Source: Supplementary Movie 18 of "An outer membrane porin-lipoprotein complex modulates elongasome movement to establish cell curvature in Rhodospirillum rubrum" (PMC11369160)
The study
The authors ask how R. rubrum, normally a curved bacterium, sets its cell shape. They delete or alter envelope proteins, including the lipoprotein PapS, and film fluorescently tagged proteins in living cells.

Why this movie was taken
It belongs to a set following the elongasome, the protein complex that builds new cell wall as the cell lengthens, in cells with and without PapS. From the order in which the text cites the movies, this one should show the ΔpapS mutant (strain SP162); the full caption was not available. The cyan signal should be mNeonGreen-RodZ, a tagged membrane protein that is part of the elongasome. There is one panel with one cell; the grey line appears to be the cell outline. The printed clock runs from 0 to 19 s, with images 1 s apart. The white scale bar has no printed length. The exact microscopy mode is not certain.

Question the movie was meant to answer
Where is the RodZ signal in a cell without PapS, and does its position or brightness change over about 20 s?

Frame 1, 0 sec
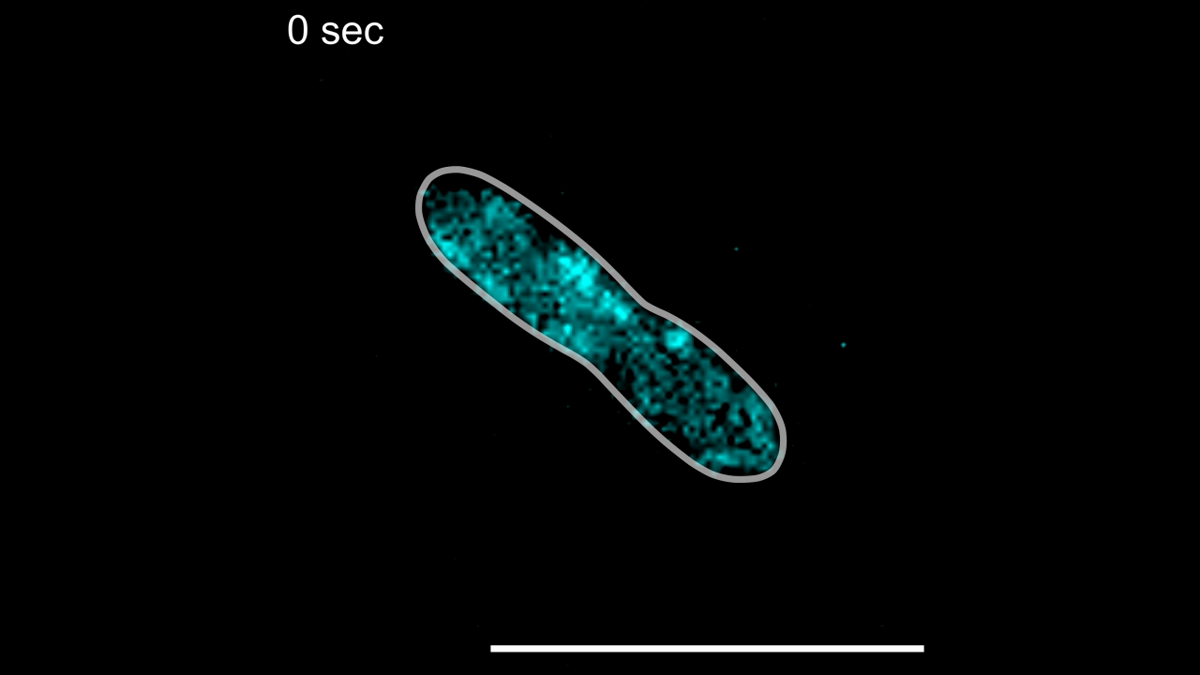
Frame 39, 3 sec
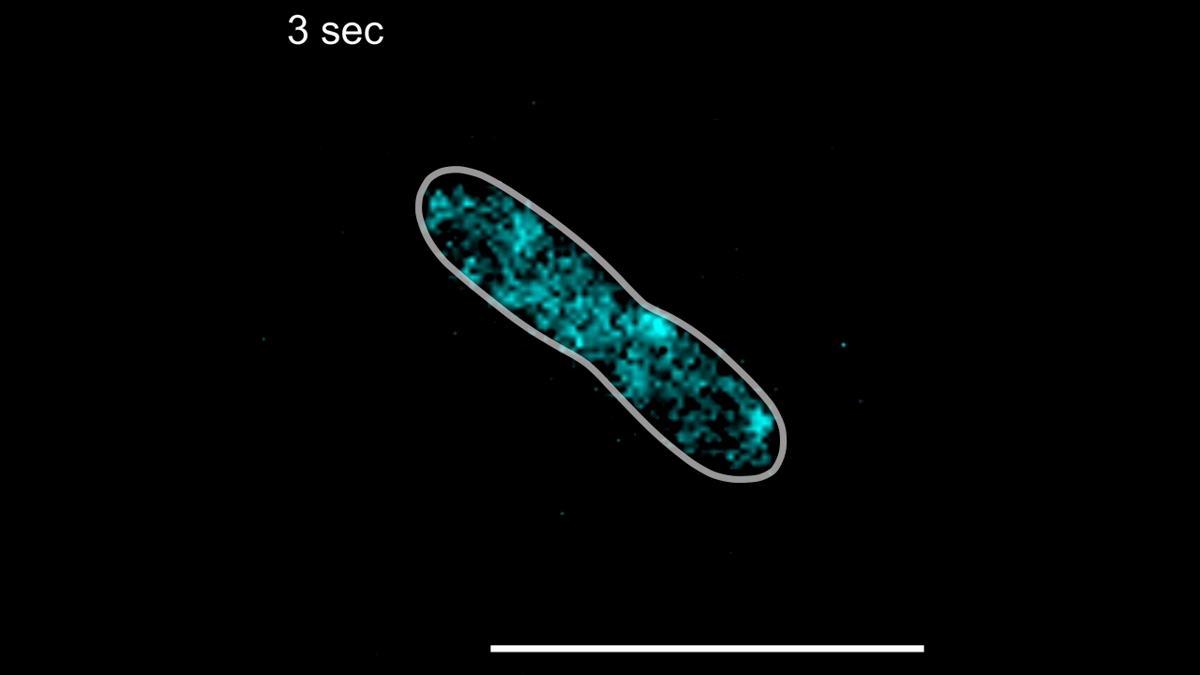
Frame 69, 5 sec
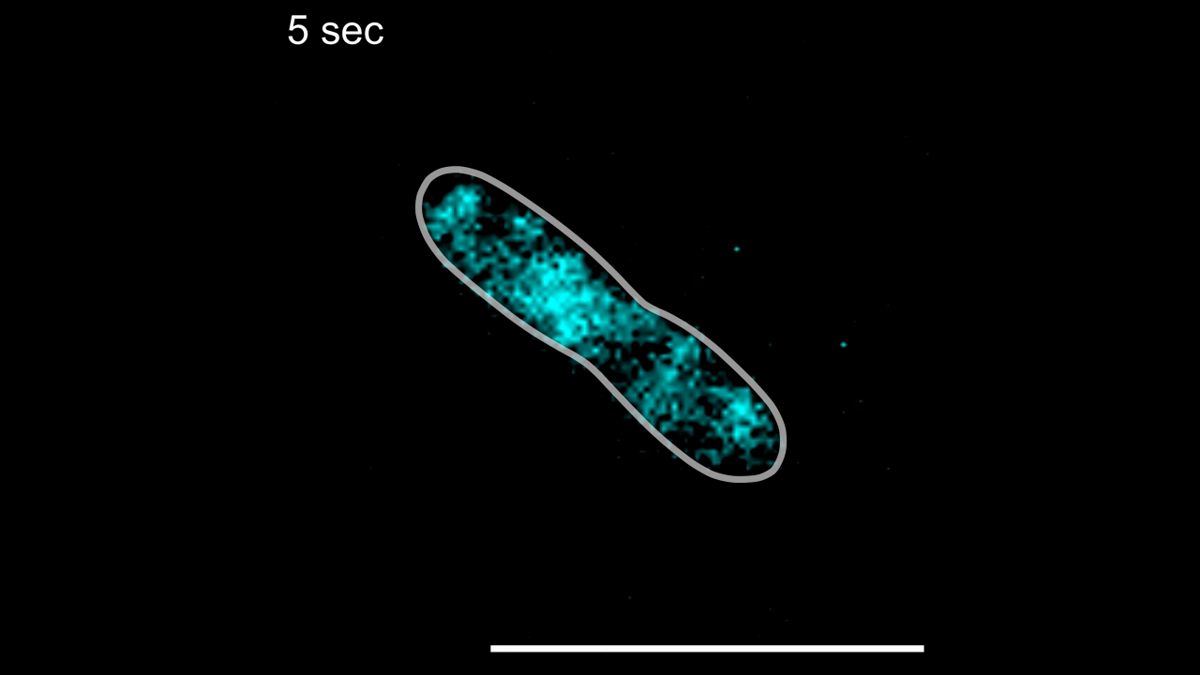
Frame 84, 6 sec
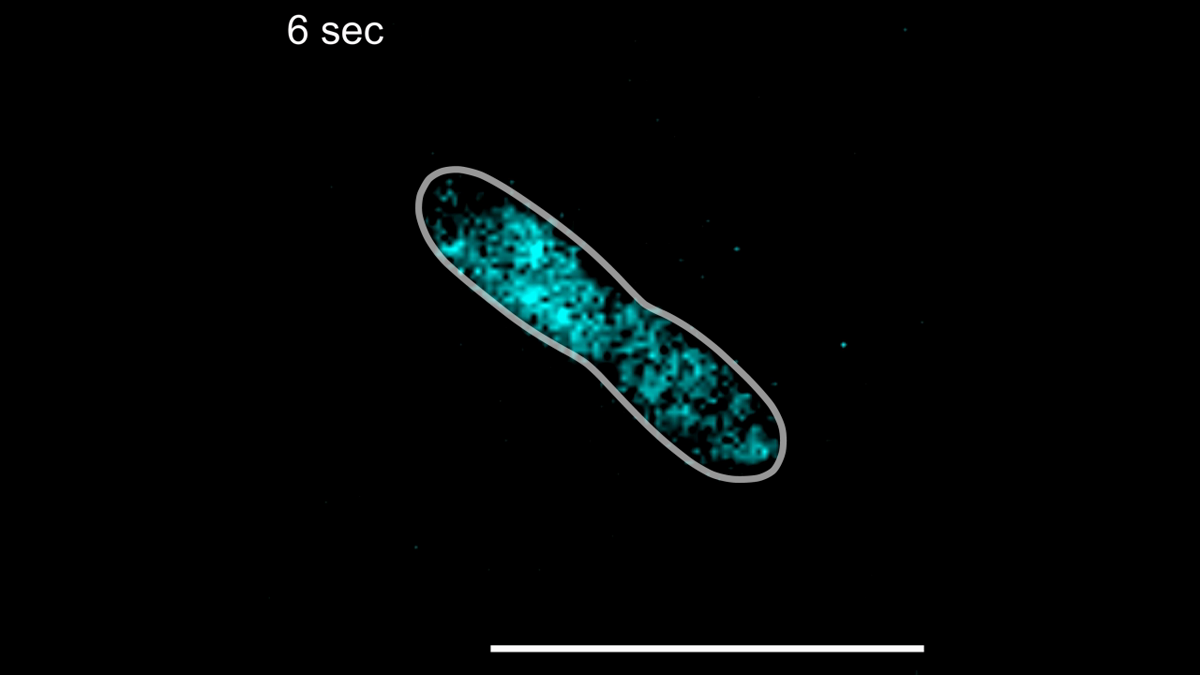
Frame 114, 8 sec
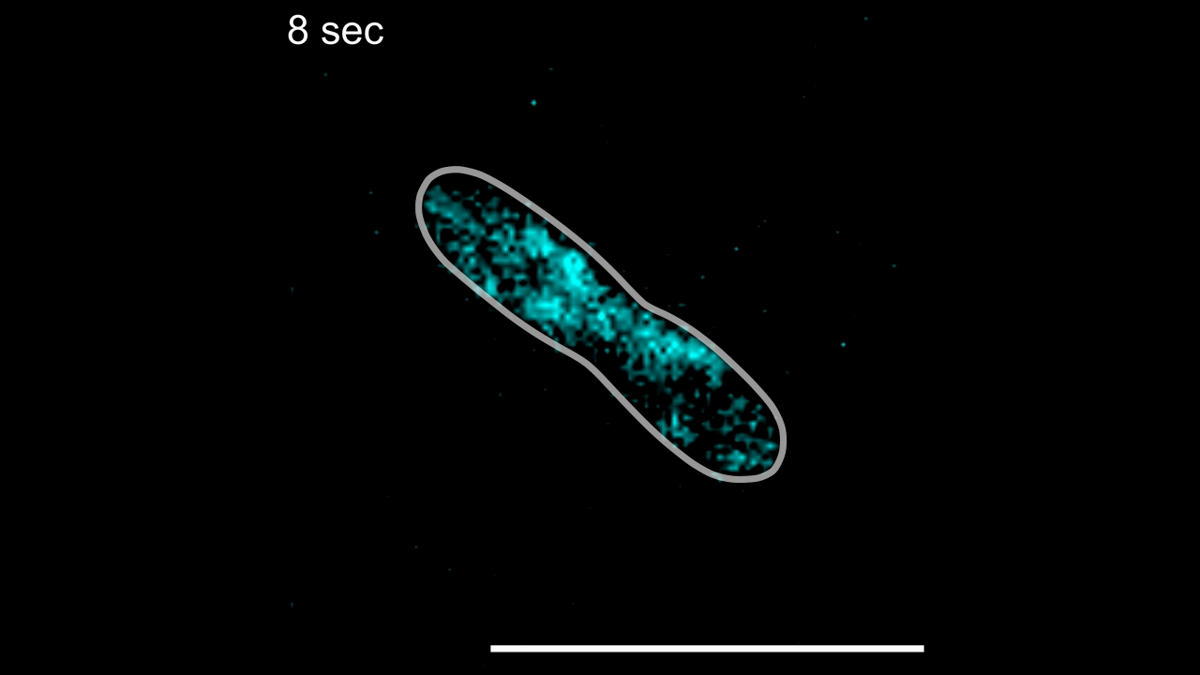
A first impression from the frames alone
RodZ repeatedly regathers at about the same place in the poorer half, despite the general reshuffling. Seen: a compact focus or patch lies close to this place at 0, 1, 4, 5, 9, 10, 11, 16, 17 and 18 s, and a streak covers it at 8 s. Between visits it is weak or absent, for example at 6 and 12 s. The notes follow these as separate transient foci and conclude that assemblies have no fixed site. Recurrence at one place within a mobile pool is not expected from uniform diffusion. Inference: a lasting but weakly binding feature, such as an MreB filament, a wall-synthesis site or local membrane curvature, may recapture RodZ even without PapS. PapS might then strengthen retention instead of creating the sites. Positions were judged by eye in one cell, and picking matching foci among many invites chance agreement.

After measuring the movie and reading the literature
One brief RodZ stay, not proven return
In one bacterium lacking the shape protein PapS, the wall-building marker RodZ is brighter in one region of the dimmer cell half, but once a single five-second stay is removed the evidence that it keeps returning to a fixed place disappears.

The decisive test came out against the finding. RodZ links MreB to the membrane-embedded wall-building machinery; the paper argues that PapS slows these complexes at the outer curve, and that RodZ foci are more dynamic without it. The first reader proposed that one place in this ΔpapS cell repeatedly regathers RodZ. There is 1 cell with 20 distinct images.

Seen: the region is brighter. Its median is 1.50 times the poorer half's mean, against 0.7-0.9 at three comparison places, and it beats the opposite flank in 19 of 20 frames, 14 of 15 before 15 s. It spans many camera pixels and drops below average at 13 s, so a hot pixel or fixed background does not explain it.

Not shown: repeated return to a fixed site. From 15 to 19 s one focus simply stays. With those frames the hot spot beats a random field of matched correlation (P=0.007); without them P=0.68. The two halves of the movie look alike (r=0.64), but comparing 0-9 s with 10-14 s gives r=0.07 (P=0.50), or -0.15 away from the neck. Only 6 of 20 frames have a focus within 0.15 µm; at 0.25 µm counts are marginal (P=0.026-0.044), and early and late peaks differ by 0.2 µm. Rising zero-clipping (10% to 45%) exaggerates late foci. A stronger region lies in the richer half.

The wider idea, lasting unevenness without PapS, gets mixed support from movie 19. Over 30 min, 5 of 8 ΔpapS cells beat a correlated-noise null, 4 of 8 exceed the cross-cell 95th percentile, and 3 of 8 keep the pattern from the first to the last 5 images. In wild type, 5 of 5 beat the null. Two ΔpapS cells touch; without them 5 of 6 correlations are positive.

Cause is untested: no MreB or wall-synthesis label is present, and the authors report that MreB fusions were not functional enough. The RodZ tag itself lowers wild-type curvature.

The source already prints these images (Supplementary Fig. 15b), their kymographs and the 42-50% of RodZ that stays immobile without PapS (Fig. 9). A multi-second stay is therefore expected from what it reports. In E. coli, PBP2 binds an immobile envelope component (PMC7089770), so fixed capture is a known idea too. Return of RodZ to one place would be new, but is not established here. Longer 1-s movies of many non-dividing ΔpapS cells with unclipped intensities and a fixed-cell control would decide.

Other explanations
1. A lasting weak feature recaptures RodZ (about 15%). For: 14/15 early frames above the opposite flank, peaks within 0.2 µm. Against: early and 10-14 s maps do not resemble each other (r=0.07); P=0.68 without the stay; 6/20 tight visits. MreB filament, synthesis site and curvature are all untested.
2. Geometry or optics: flank or neck bias, tilt, focus (about 12%). For: constricting cell, early peaks on the mask edge. Against: brightness swings 0.86-4.0x; maximum still P=0.011 without the neck.
3. Hot pixel, background, splice (about 3% or less): against, checks. Raised black level inflates late contrast but does not set the place.

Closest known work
PMC11369160 (source, opened): same images; substantial immobile RodZ remains without PapS. Recurrence at a place not tested.
PMC7089770 (opened; nearest independent paper): E. coli PBP2 binds an immobile envelope component independent of MreB and switches between immobile and moving. Differs in species, protein and single-molecule method; no repeated RodZ visits. What would be new is PapS-independent return of RodZ to one place, which is not shown here.
PMC8429850 (opened): Caulobacter midcell growth and MreB; no RodZ, not seconds-scale.
PMC5876373 (opened by keyword, no match; abstract read) and PMC6052060 (abstract only): RodZ changes MreB curvature preference in E. coli.

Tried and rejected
Focus detection contaminated by the outline (18/20 frames) redone with an eroded mask. First random-field null too narrow redone. Trend removal for other movies left shape symmetry; replaced by flip subtraction. My earlier reading that half-to-half similarity showed lasting unevenness in this cell was dropped: it depends on 15-19 s. Movie 19 nulls now run; without the two touching cells the mean is 0.43, 5 of 6 positive. Not possible here: fixed-cell control, MreB or wall-synthesis label, unclipped intensities, more 1-s ΔpapS cells.

